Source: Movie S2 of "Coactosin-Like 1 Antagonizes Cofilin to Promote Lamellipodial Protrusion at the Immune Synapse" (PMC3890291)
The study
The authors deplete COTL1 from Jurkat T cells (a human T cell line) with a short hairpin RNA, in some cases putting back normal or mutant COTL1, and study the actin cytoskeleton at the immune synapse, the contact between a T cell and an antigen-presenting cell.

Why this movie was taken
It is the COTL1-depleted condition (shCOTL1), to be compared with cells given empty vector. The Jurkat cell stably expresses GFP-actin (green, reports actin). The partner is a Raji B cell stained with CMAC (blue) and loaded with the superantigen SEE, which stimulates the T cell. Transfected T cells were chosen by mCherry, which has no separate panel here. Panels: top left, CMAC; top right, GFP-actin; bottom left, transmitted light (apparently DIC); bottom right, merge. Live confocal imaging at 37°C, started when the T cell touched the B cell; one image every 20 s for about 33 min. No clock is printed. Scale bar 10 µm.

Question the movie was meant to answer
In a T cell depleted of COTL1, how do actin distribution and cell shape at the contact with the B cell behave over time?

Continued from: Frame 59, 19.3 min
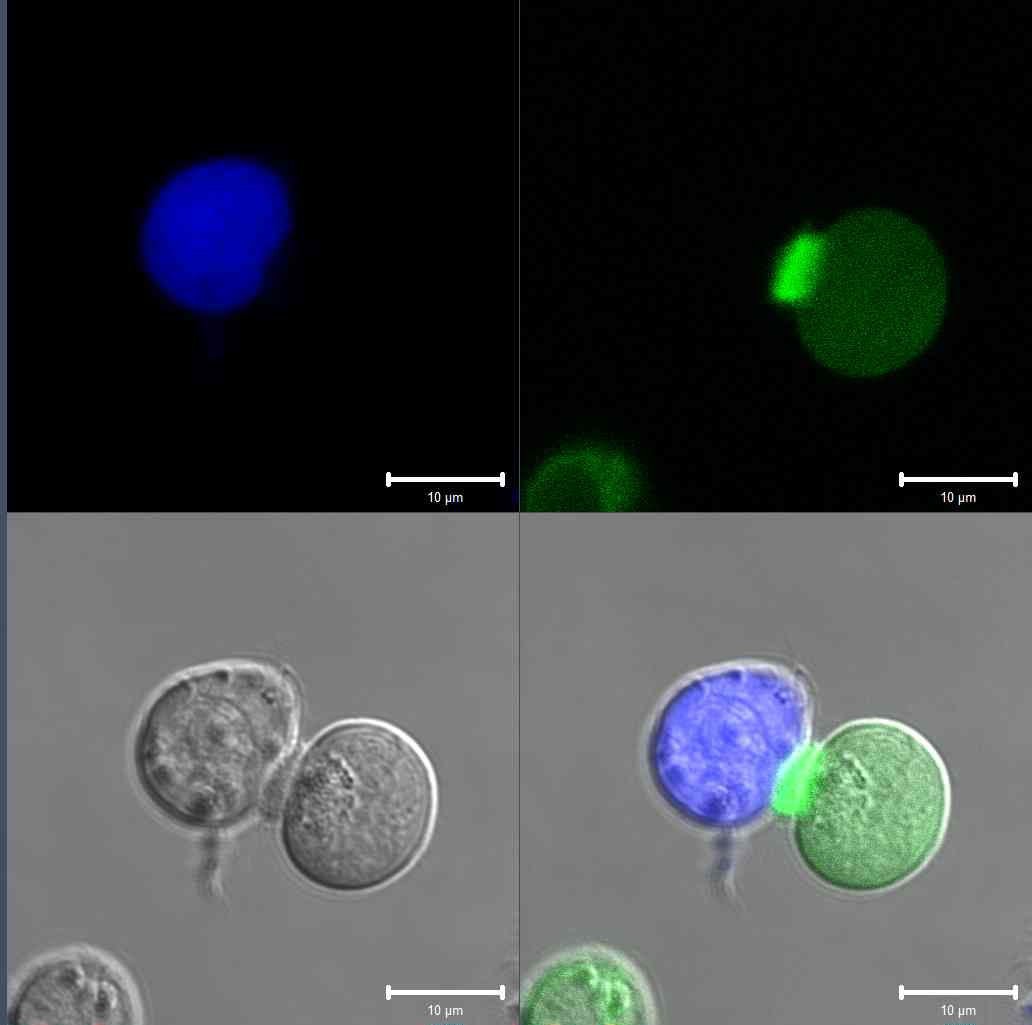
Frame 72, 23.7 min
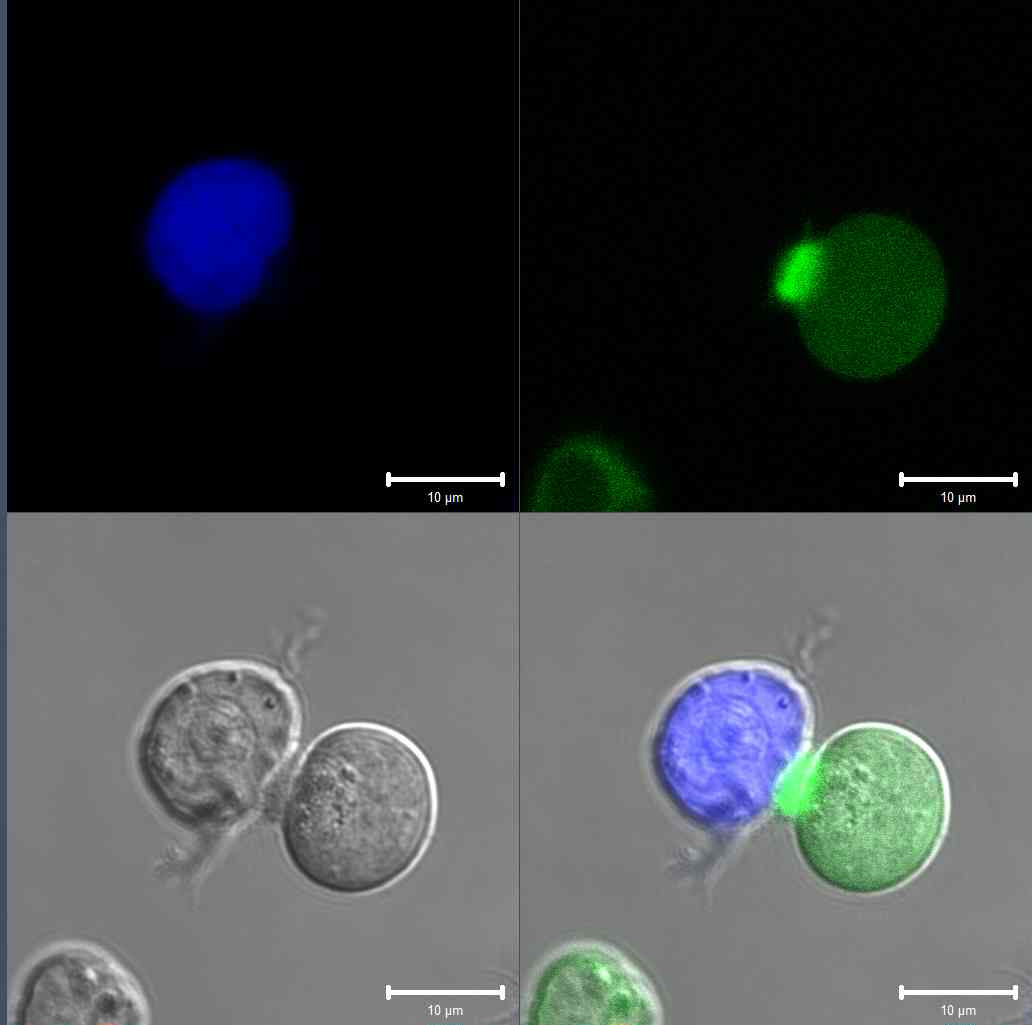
The T cell is slowly losing actin from a compact synapse. The GFP-actin pad stays filled through its centre, just as bright at its core and about 3 µm deep, but its length eases from about 6.5 to 5.5–6 µm and its total signal falls by about 15%. Cytoplasmic GFP-actin rises by about 5% meanwhile, and the unpartnered cell dims, so bleaching cannot explain the redistribution. Disassembly at the pad's edges probably now outpaces assembly and returns actin to the cytoplasm, although tilt of the pair could move some of the pad out of the section. A faint GFP-actin spike at the edge by the B cell's upper flank suggests that local protrusion continues without renewed spreading. The T-cell body stays round behind its neck, with vesicles still on the synapse side. Near 24 min, COTL1 depletion has not caused actin collapse here.

The B cell drives most of the shape change. From about 20 min its upper-flank folds re-extend into slender processes reaching roughly 5 µm, so their earlier withdrawal was temporary. Its lower process broadens at the base and splays into fine branches; the lack of GFP-actin in both supports continued remodelling of its own surface.

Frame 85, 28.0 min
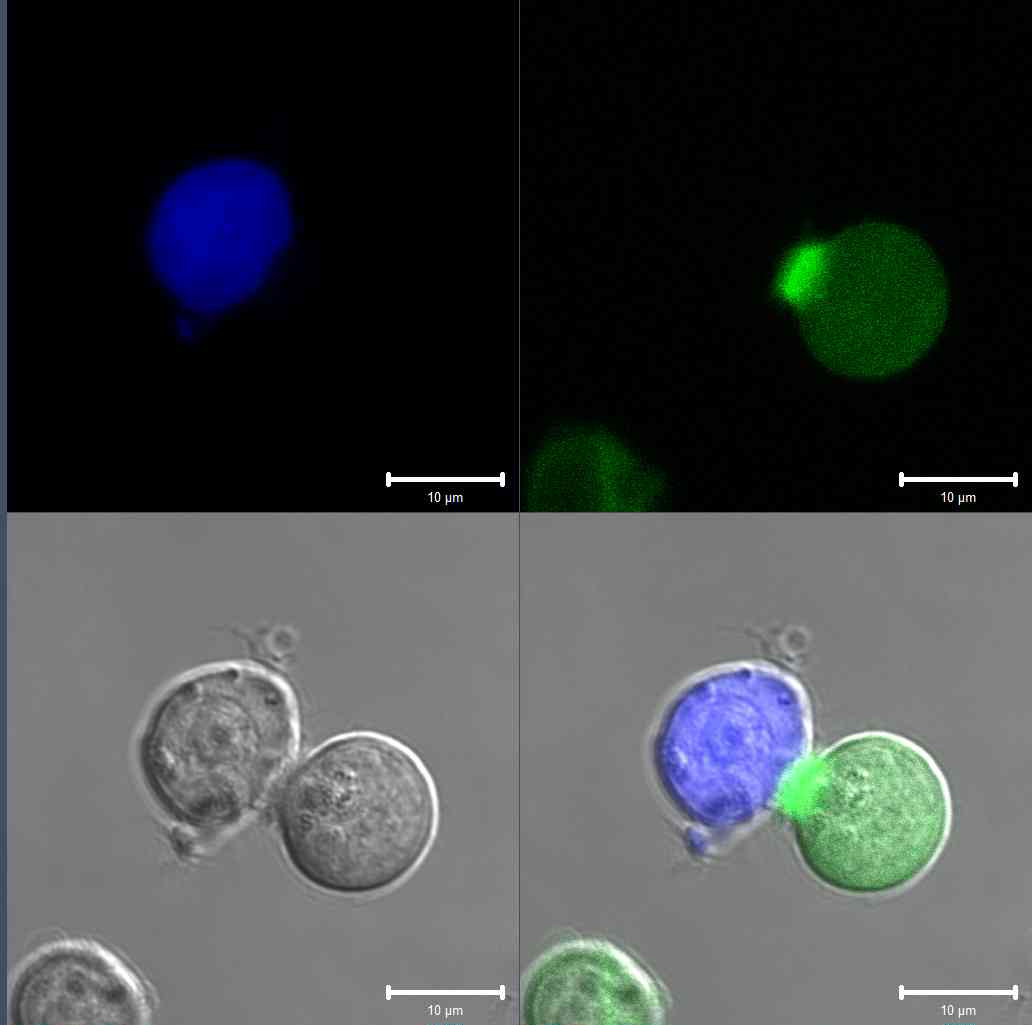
The T cell keeps a compact, polarised synapse while its actin content goes on falling. The GFP-actin pad stays filled and holds about the same length, but loses roughly another 10% of its total signal; its side facing the T-cell body looks softer and a little dimmer, so the rear of the network may be thinning. Cytoplasmic GFP-actin does not dim with it, which again favours net disassembly over bleaching, although focus could contribute. The body draws back by a further 0.4 µm or so and rounds slightly more, while vesicles stay clustered behind the pad. At 28 min, COTL1 depletion has not caused the actin to collapse or the pair to separate.

The B cell is withdrawing its projections. Its branched lower process shortens progressively, and by about 26 min its tip has become a compact, CMAC-containing knob, probably as cytoplasm gathers there during retraction. From about 26.7 min its upper processes also shorten and curl into a loop. Its contact face is less indented, perhaps because the pad presses less or the B-cell cortex is recovering its shape.

The unpartnered cell ruffles again by 28 min, extending an actin-containing protrusion.

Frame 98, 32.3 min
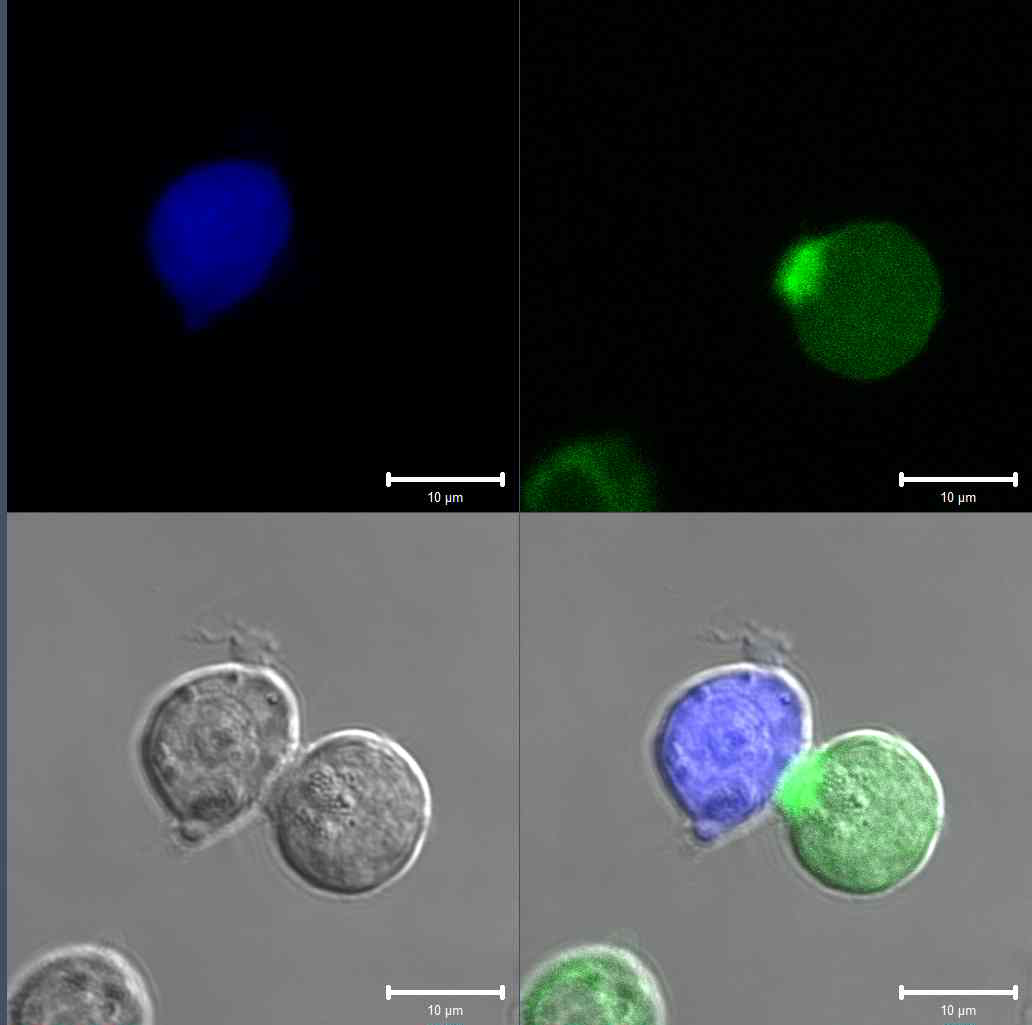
The T cell is still holding its compact synapse, and its body now settles slightly back toward the B cell while its outline stops being smoothly round. The body's far side moves in by about 0.5 µm while the GFP-actin pad stays in place, so the neck shortens and the earlier withdrawal partly reverses. From about 29 min the surface away from the synapse flattens into shallow facets with blunt corners, clearest near 30–31 min, then partly rounds again by 32.3 min. GFP-actin does not concentrate there, so cortical tension may be easing locally behind a stable adhesion, although a small rotation could contribute. The pad stays bright and filled at nearly the same length, and its loss of signal continues but slows to about 7%. Vesicles stay on the synapse side. After 32 min, COTL1 depletion has caused neither actin collapse nor renewed spreading here.

The B cell draws its lower process in, so the CMAC-filled knob joins a tapered cone by about 31 min, supporting cytoplasm returning during retraction. Its upper loop opens into a compact tuft with fine filaments.

The unpartnered cell withdraws its latest ruffle, then briefly protrudes again near 30 min.

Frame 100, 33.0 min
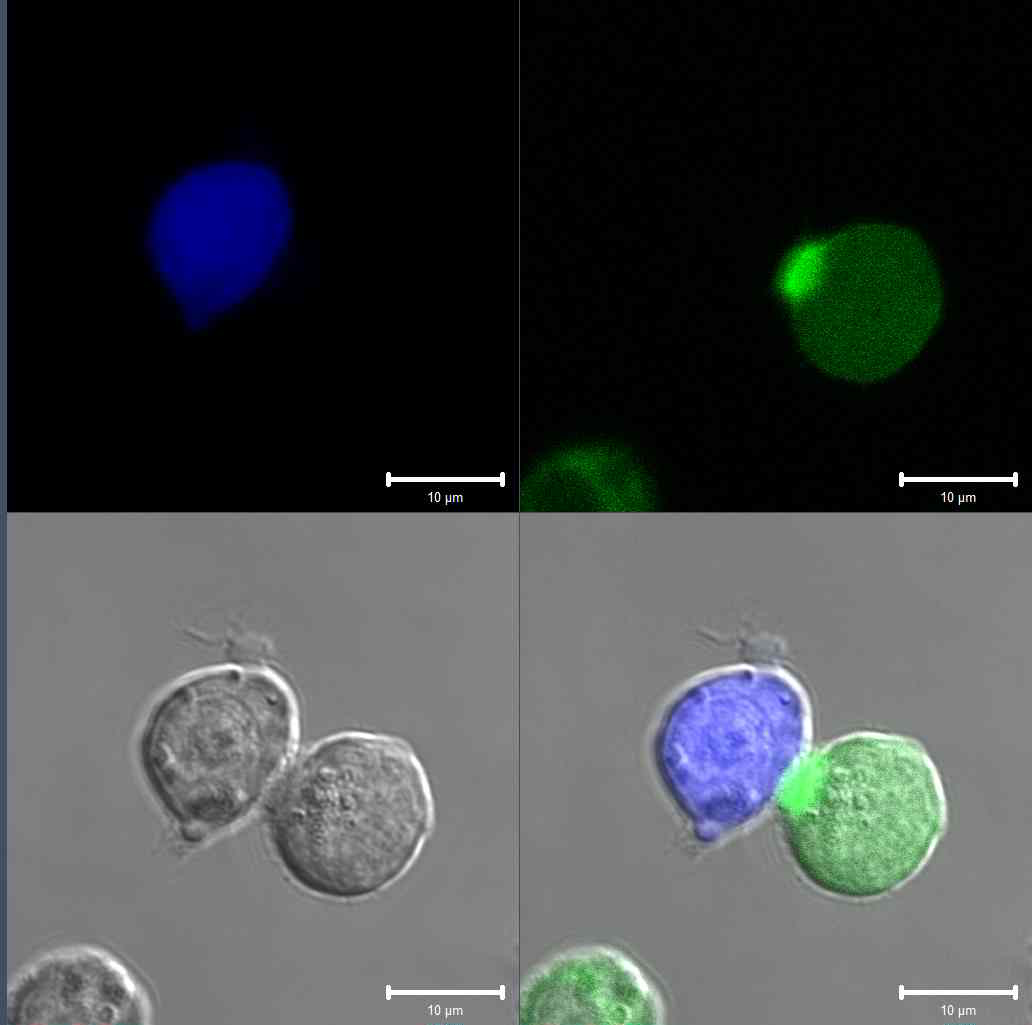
The T cell keeps its compact synaptic pad while its body outline becomes angular again. The GFP-actin pad stays bright, filled and about the same length. On the side away from the synapse, a slight bump by 32.7 min becomes flattened facets with blunt corners at 33 min, a sharper version of the faceting that began near 29 min. GFP-actin does not concentrate at those corners, so this is probably a local change in cortical tension rather than a new actin-rich ruffle, though a small rotation or focus shift could contribute. The vesicles stay on the synapse side but look more loosely grouped, so polarity persists.

The B cell changes little: its upper tuft stays compact with a fine filament, and its lower knob remains at the cone tip.

Over 33 min, this COTL1-depleted cell built synaptic actin to a peak near 10 min, then lost roughly 35–40% of it while keeping a filled pad. The study's vector cell also ends on a narrow neck, so the narrow late contact is not peculiar to depletion. What this cell lacks is the vector cell's large early lamellipodia around the B cell, which fits impaired protrusion, though one cell of each cannot establish it.

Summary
The superantigen SEE links the Raji B cell's MHC class II to the T-cell receptor. In T cells generally, this drives Arp2/3-dependent actin branching at the contact. The COTL1-depleted T cell began with GFP-actin at both edges of a contact about 9 µm long (0 min), and these edges brightened strongly by 3 min. They joined into one band by about 5.3 min, though its middle stayed dimmer until about 9–10 min; a shelf reached along the B cell's lower flank by 6.3 min. The cell withdrew most of that shelf by about 8.7 min. Its actin became a shorter, deeper pad, about 7 µm long at 15 min and 5.5–6 µm at 23.7 min, while the body drew back behind a broad neck. Synaptic GFP-actin peaked near 9–11 min and then fell by roughly 35–40% by 33 min, mostly after 15 min, as cytoplasmic GFP-actin rose slightly, so net disassembly is more likely than bleaching. The pad nonetheless stayed bright and filled. The body settled partly back after 28 min and its far side became faceted from about 29 min. Vesicles stayed behind the synapse, so polarity persisted, while the B cell extended and withdrew its own processes.

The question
The movie answers it for this cell. Actin gathers at the contact edges (0–3 min), fills the contact (about 4–10 min), then persists as a slowly shrinking pad without a visibly cleared centre. The lamellipodium-like shelf is small and brief, and the cell stays mostly round. Depletion therefore did not abolish actin recruitment or retention. Compared with the study's other movies, the clearest difference is early: the vector cell throws two large actin-rich lobes around its B cell for about the first 11 min, its actin spanning about 18 µm in the first few minutes against 9–10 µm here, and the cell given back normal COTL1 also spreads widely, to about 14–16 µm. A cell given back the ABM (presumably actin-binding-deficient) form makes no lasting lamellipodium and a small pad. Late on, the vector cell also condenses to a filled pad and ends on an even narrower neck, so narrowing and an uncleared centre are not specific to depletion. This fits COTL1 supporting lamellipodial protrusion, perhaps by stabilising filaments (PMC11260685) or opposing cofilin, but it rests on one cell per condition in one optical section, with different B cells and GFP-actin levels, and any remaining COTL1 is unknown.

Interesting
1. The T cell's contact shortens by about a third while its actin first accumulates and then declines, so protrusion, accumulation and loss may be separable. I am fairly sure of the changes, though tilt could exaggerate them. Volumetric imaging, with photobleaching recovery to measure turnover and acute myosin II or Arp2/3 inhibition, in depleted, control and rescued cells, would test the cause.

2. The B cell's contact face becomes concave (15 min) and later less so (33 min), suggesting that the T-cell pad presses on it and then, with less actin, presses less. The indentation is likely real; the force is a guess. Deformable stimulatory beads could measure it, and B-cell membrane labelling would show the interface.

3. The B cell builds branched processes, then retracts one into a CMAC-containing knob (23.7–33 min). MHC class II signalling could stimulate this, but spontaneous activity is equally possible. I am confident of the B-cell origin, not the trigger. Labelling B-cell actin and comparing pairs with and without SEE, plus unpaired B cells, would test it.

